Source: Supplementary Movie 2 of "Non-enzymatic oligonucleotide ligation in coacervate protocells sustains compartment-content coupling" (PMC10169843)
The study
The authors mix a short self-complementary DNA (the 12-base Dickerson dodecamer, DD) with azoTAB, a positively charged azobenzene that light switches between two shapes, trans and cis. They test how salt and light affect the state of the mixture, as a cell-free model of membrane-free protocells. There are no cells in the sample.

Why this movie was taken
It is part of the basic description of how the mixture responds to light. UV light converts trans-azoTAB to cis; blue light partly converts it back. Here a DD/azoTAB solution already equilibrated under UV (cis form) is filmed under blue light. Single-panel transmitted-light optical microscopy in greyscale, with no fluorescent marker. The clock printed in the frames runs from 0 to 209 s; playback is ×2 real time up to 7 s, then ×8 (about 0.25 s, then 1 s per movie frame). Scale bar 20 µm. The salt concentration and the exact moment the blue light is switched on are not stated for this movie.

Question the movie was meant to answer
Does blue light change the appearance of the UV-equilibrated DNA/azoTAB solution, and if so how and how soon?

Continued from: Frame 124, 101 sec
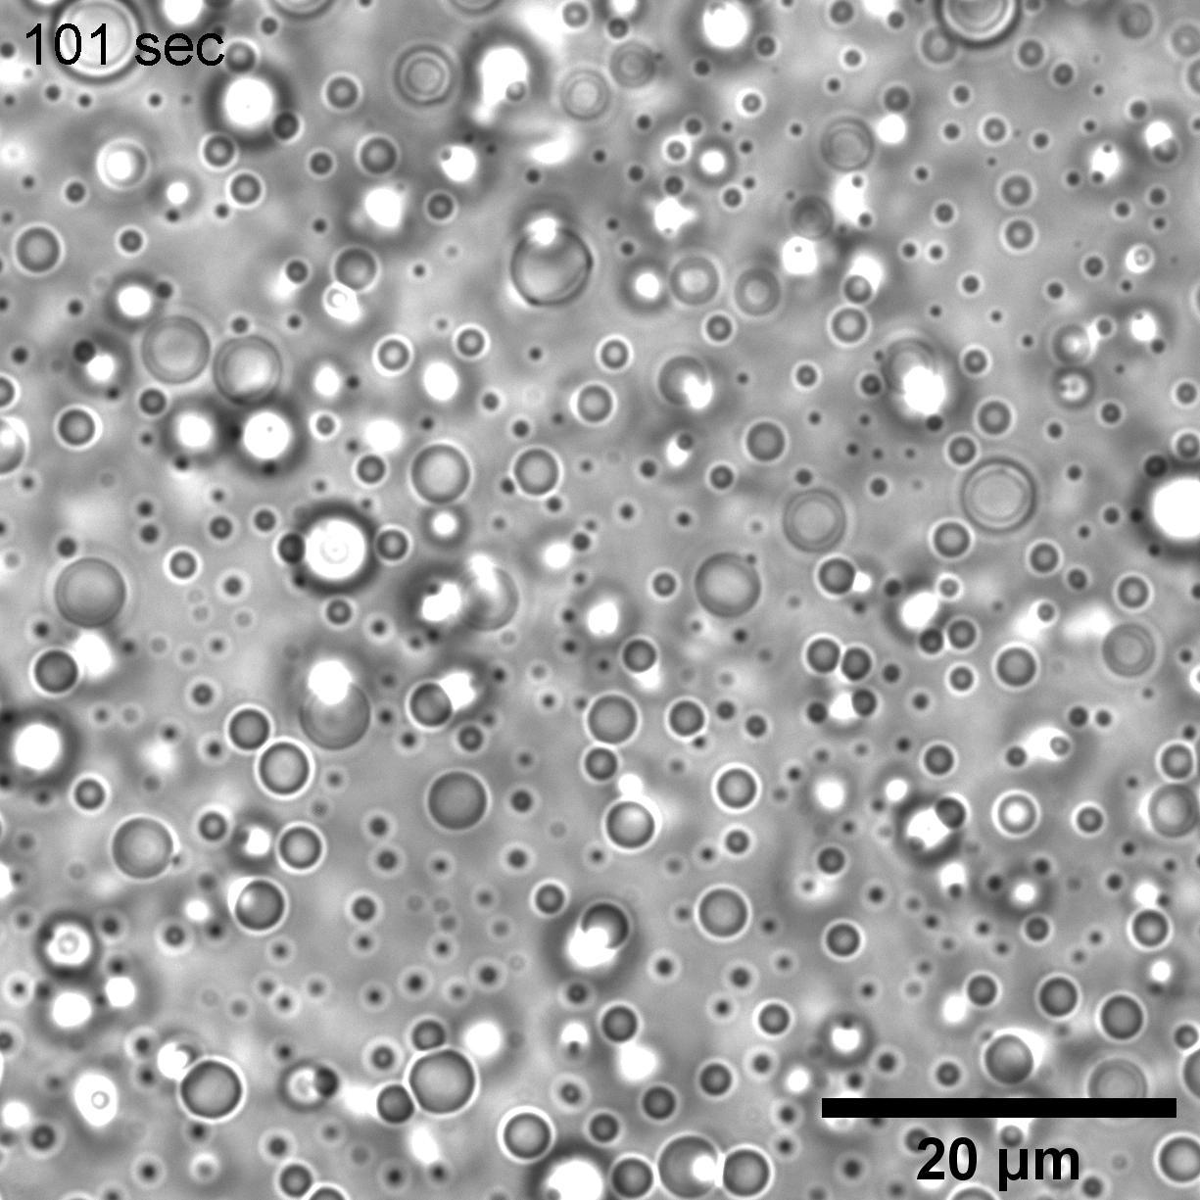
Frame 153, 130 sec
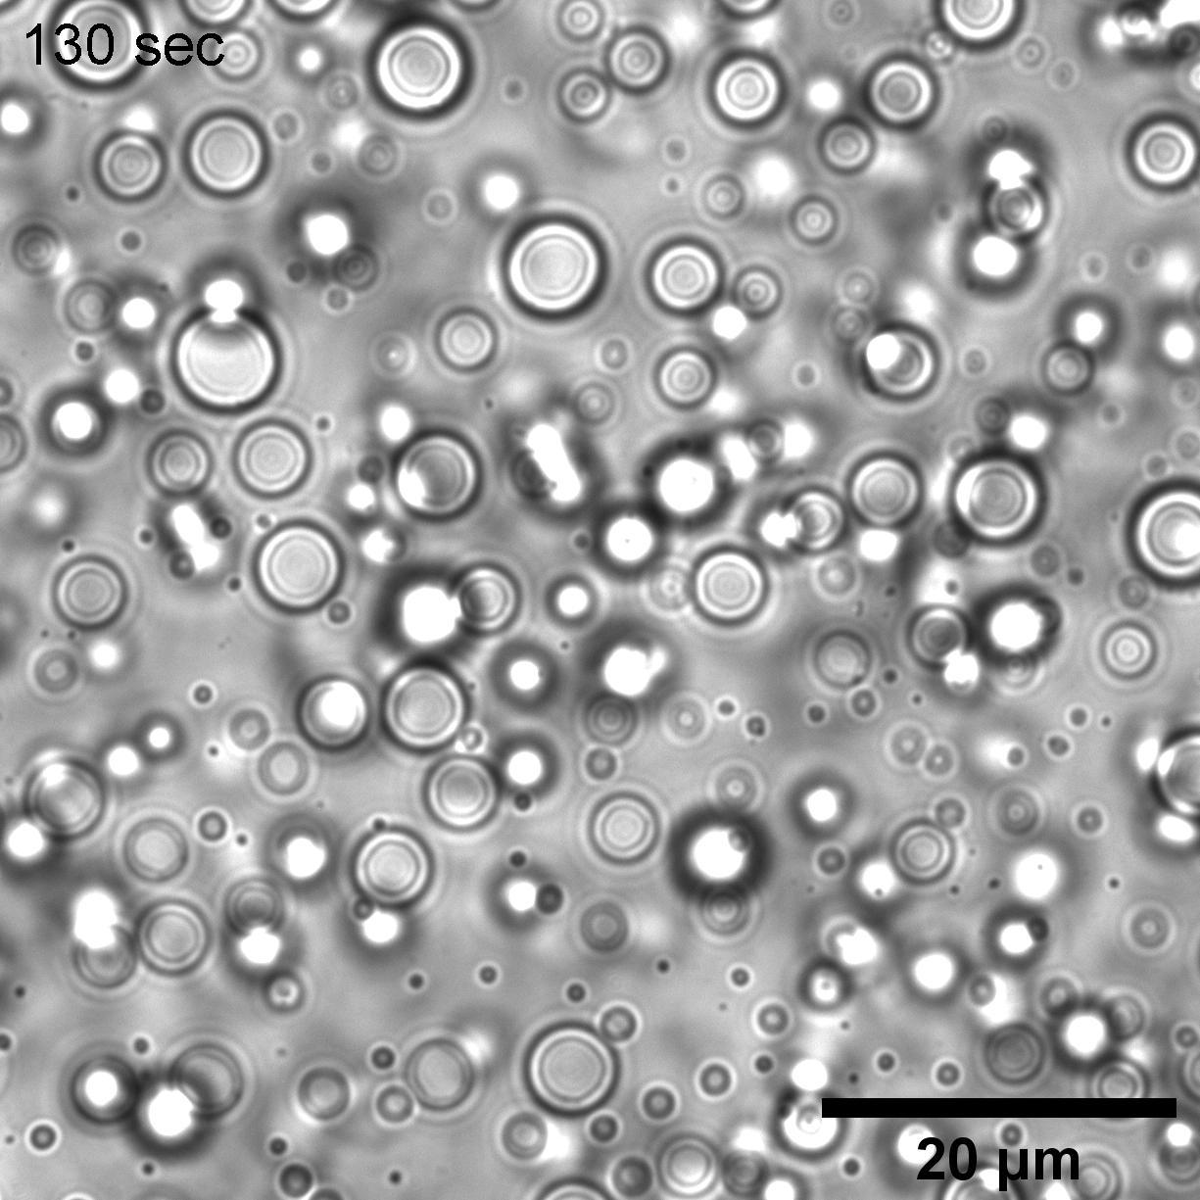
The attached DNA/azoTAB droplets now grow mainly by fusion, with one another and with droplets arriving from the solution. Two neighbours, each just under 4 µm wide, sit side by side until 119 s; one second later a single round droplet of roughly 5-5.5 µm occupies the space between them. Conserved volume predicts nearly 5 µm, so their merger probably accounts for most of it, and free droplets that lay over both could supply the rest. Rounding up within about 1 s is the strongest evidence yet for a liquid, and the shift to a middle position suggests the glass does not pin droplets firmly.

Other attached droplets widen in steps, not smoothly: one near 3.3 µm becomes roughly 4.5 µm between 120 and 125 s, just after a free droplet overlapped it. That fits capture of settling material.

Small attached droplets also anchor large free ones. One free droplet about 4 µm wide hovers for at least 6 s over attached droplets of about 1 µm; at 122 s it is suddenly attached close to where one of them sat, and that small one is gone. Another large droplet becomes attached in the same way at 106 s. Such captures help explain why the smallest attached droplets have become much sparser. Molecular transfer to larger droplets could contribute, but defocus of this layer prevents a reliable count.

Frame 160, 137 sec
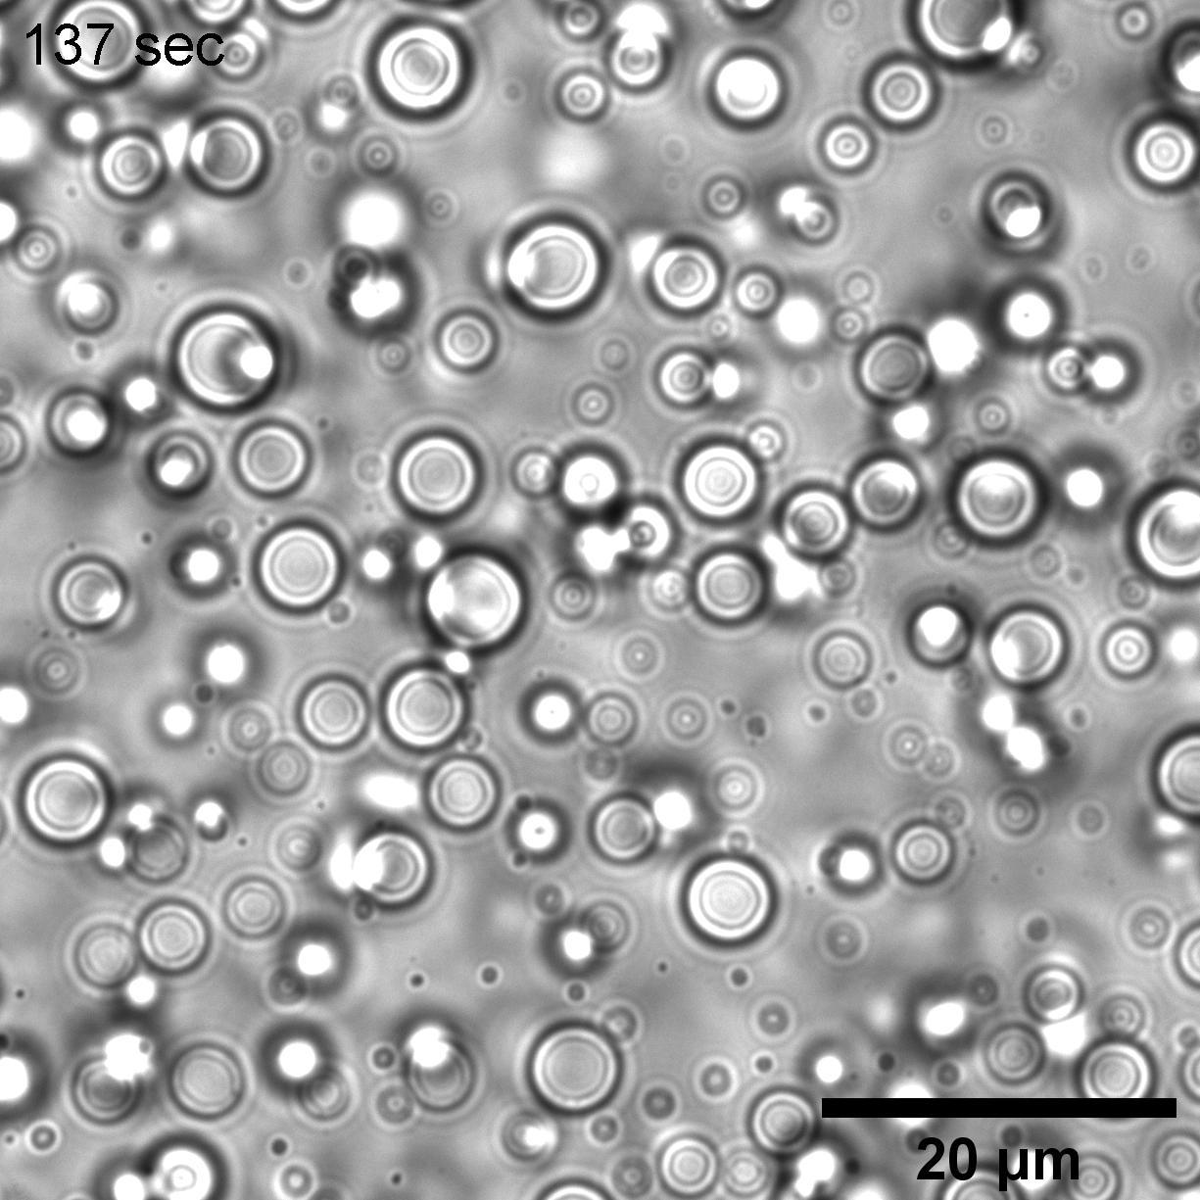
Settling droplets now supply most of the growth at the surface, each joining the attached layer in one quick step. One large free droplet overlaps a small attached one from 130 to 134 s; by 135 s a single sharply focused droplet about 4.5-5 µm wide has replaced both. Similar replacements occur between 131 and 132 s and between 132 and 133 s, the latter turning a roughly 3.5 µm attached droplet into one of about 5.2 µm.

The wait of several seconds followed by joining within about 1 s suggests that approach and drainage of the thin water film between droplets are slow, while fusion of the low-viscosity liquid is fast. I cannot see the droplets' heights, so the wait may simply be sinking time.

In two cases the merged droplet lies closer to the attached partner than to the arriving one, so the glass may hold droplets more firmly than I suggested. Most attached neighbours kept their places, and none clearly fused with each other.

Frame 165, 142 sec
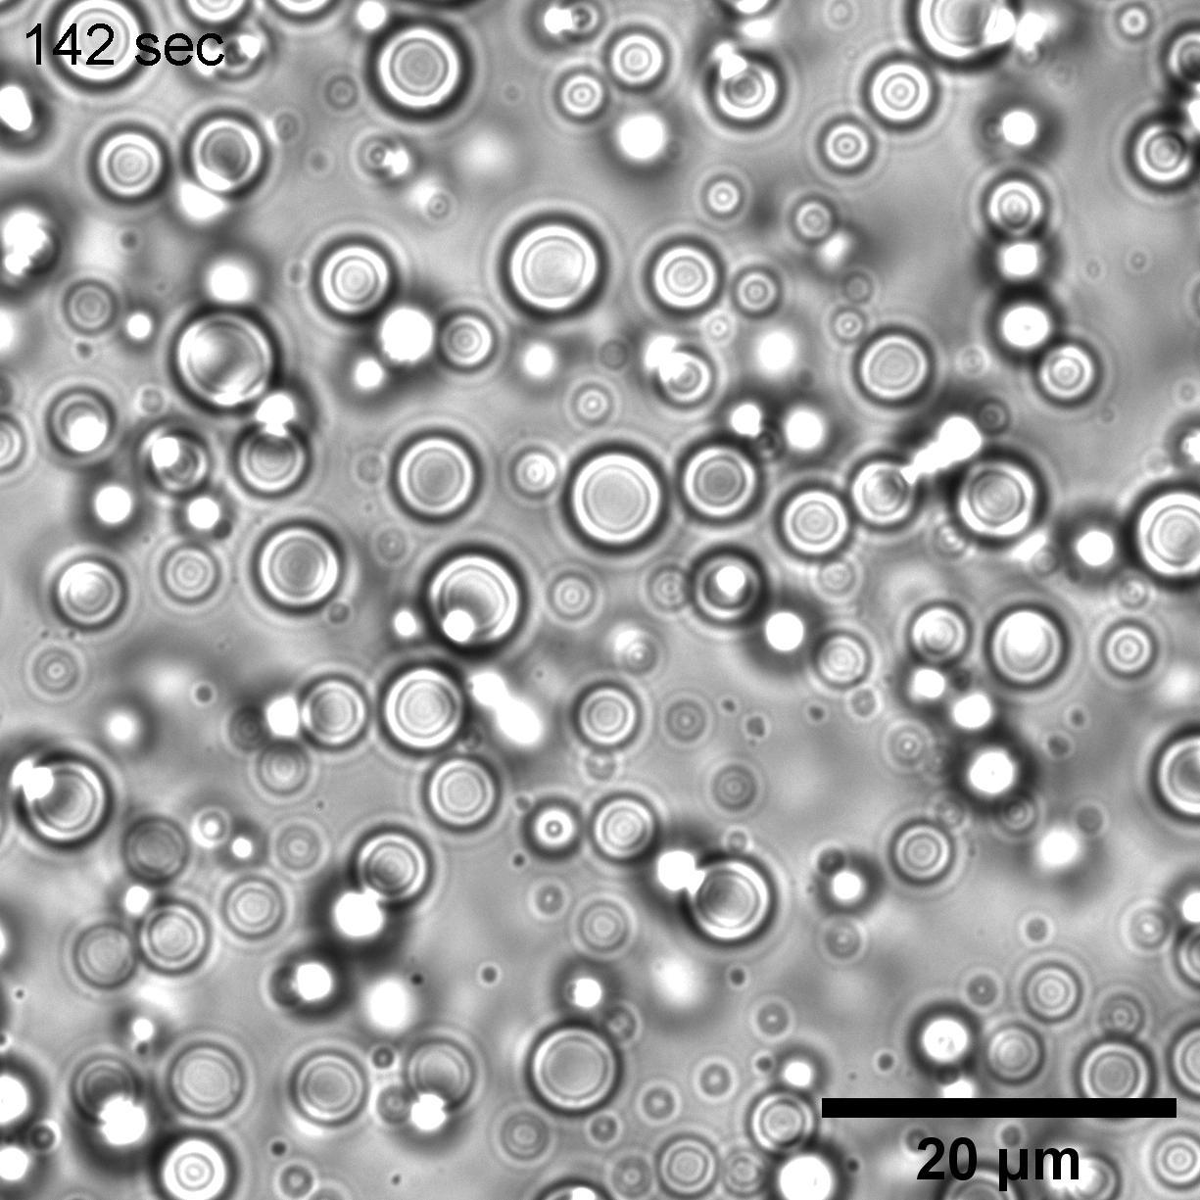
Free droplets keep feeding the attached layer, sometimes after fusing with each other close to the glass. Two adjacent DNA/azoTAB droplets, each about 3 µm wide, hold nearly still until 138 s; both then slide about 1 µm within a second, and by 140 s a single droplet of about 4 µm rests midway between them. Their summed volume predicts 3.9 µm, so fusion of the pair explains it fully. Both kept the bright, lens-like centre of droplets not yet spread on the glass, and attached neighbours did not move, so the pair was probably not yet held by the surface. A free droplet touching them vanishes by 141 s as the merged droplet reaches about 5 µm, so it was probably absorbed. One fusion may have helped trigger the next by shifting and enlarging the surface in contact.

Elsewhere, three small attached droplets each widen within a single second as overlapping free droplets disappear, and two of these stay almost exactly where the attached partner sat. So an attached partner seems to set the final position, while two partners not held by the glass meet in the middle.

Overlap does not guarantee fusion: one free droplet lies over an attached droplet for several seconds, then drifts off by 142 s, leaving it about the same size. It was probably still above it, or kept apart by an undrained water film.

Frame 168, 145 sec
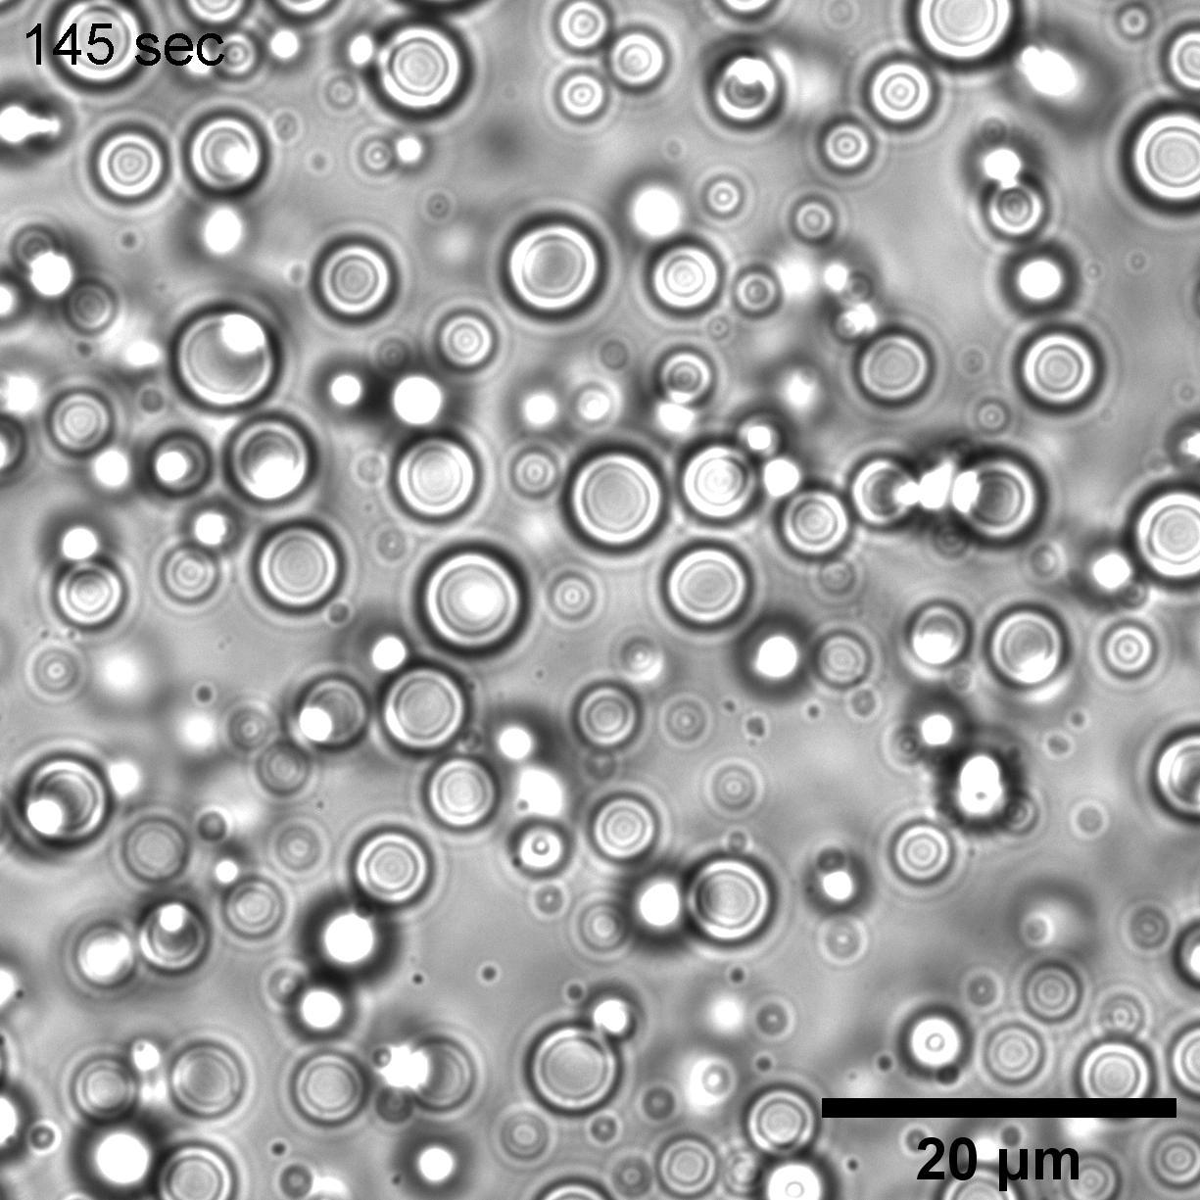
Capture of free droplets remains the main route by which the attached DNA/azoTAB layer grows. Between 142 and 143 s, two attached droplets, roughly 3 and 4 µm wide, become about 4 and 4.7 µm as the free droplets at their edges vanish, both staying close to the attached partner's place. By 144 s another, near 3.3 µm, reaches about 5.4 µm but shifts roughly 1 µm toward its arriving partner. A large incoming volume can probably drag the contact line, so the glass resists sliding without locking droplets in place.

An attached droplet near 3.9 µm also widens to about 4.5 µm, shifting toward a small attached neighbour that disappears. Fusion with it is likely, perhaps together with the free droplet overlying them.

Contact still often fails to produce fusion. Two free droplets look like one elongated body at 143 s but are separate again at 144 s, so they probably passed at different heights. Another slides off an attached droplet, leaving its size unchanged.

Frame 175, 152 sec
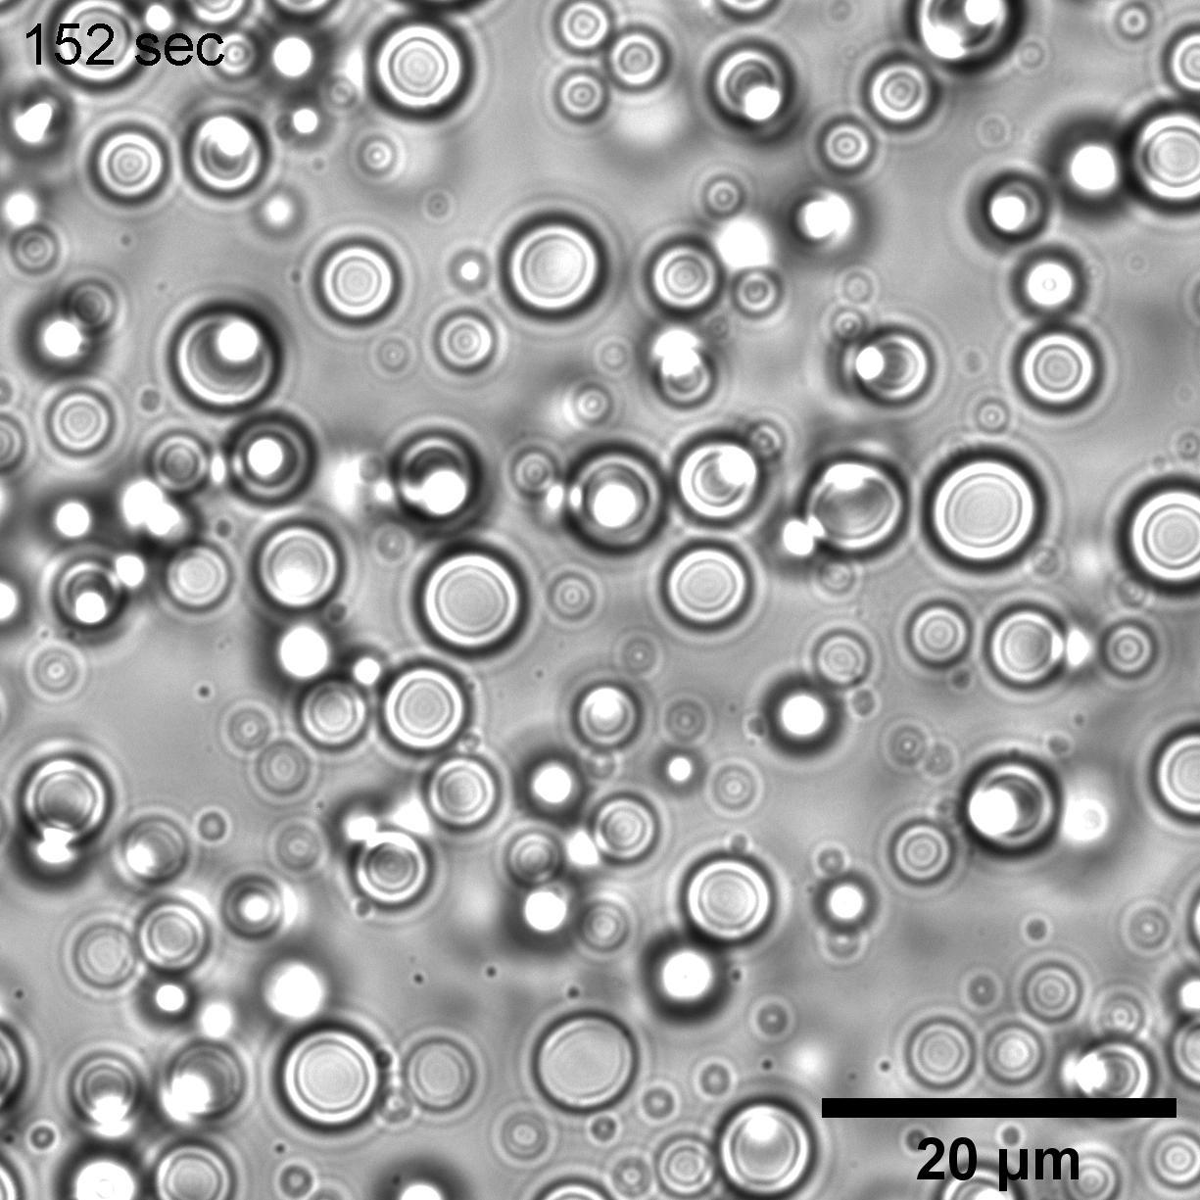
The attached DNA/azoTAB layer keeps gaining volume in quick steps, and clusters now collapse into single droplets. Two attached neighbours about 3.7 µm wide become one by 146 s, almost exactly midway between their former places. It reaches about 5.3 µm by 152 s; the pair alone would give about 4.7 µm, so free droplets probably contributed. Beside it, an attached droplet near 4.2 µm holds free droplets at its edge until 148 s, then appears about 5.9 µm wide by 150 s, consistent with capture of several. Elsewhere, a tight cluster around a small attached droplet gives way to one nearly 5 µm wide.

Contact still does not ensure fusion: a free droplet crosses an attached one between 146 and 151 s and leaves its size unchanged. Several free droplets move 3-5 µm the same way while attached ones stay put, so gentle flow, besides settling and Brownian motion, probably helps bring droplets together.

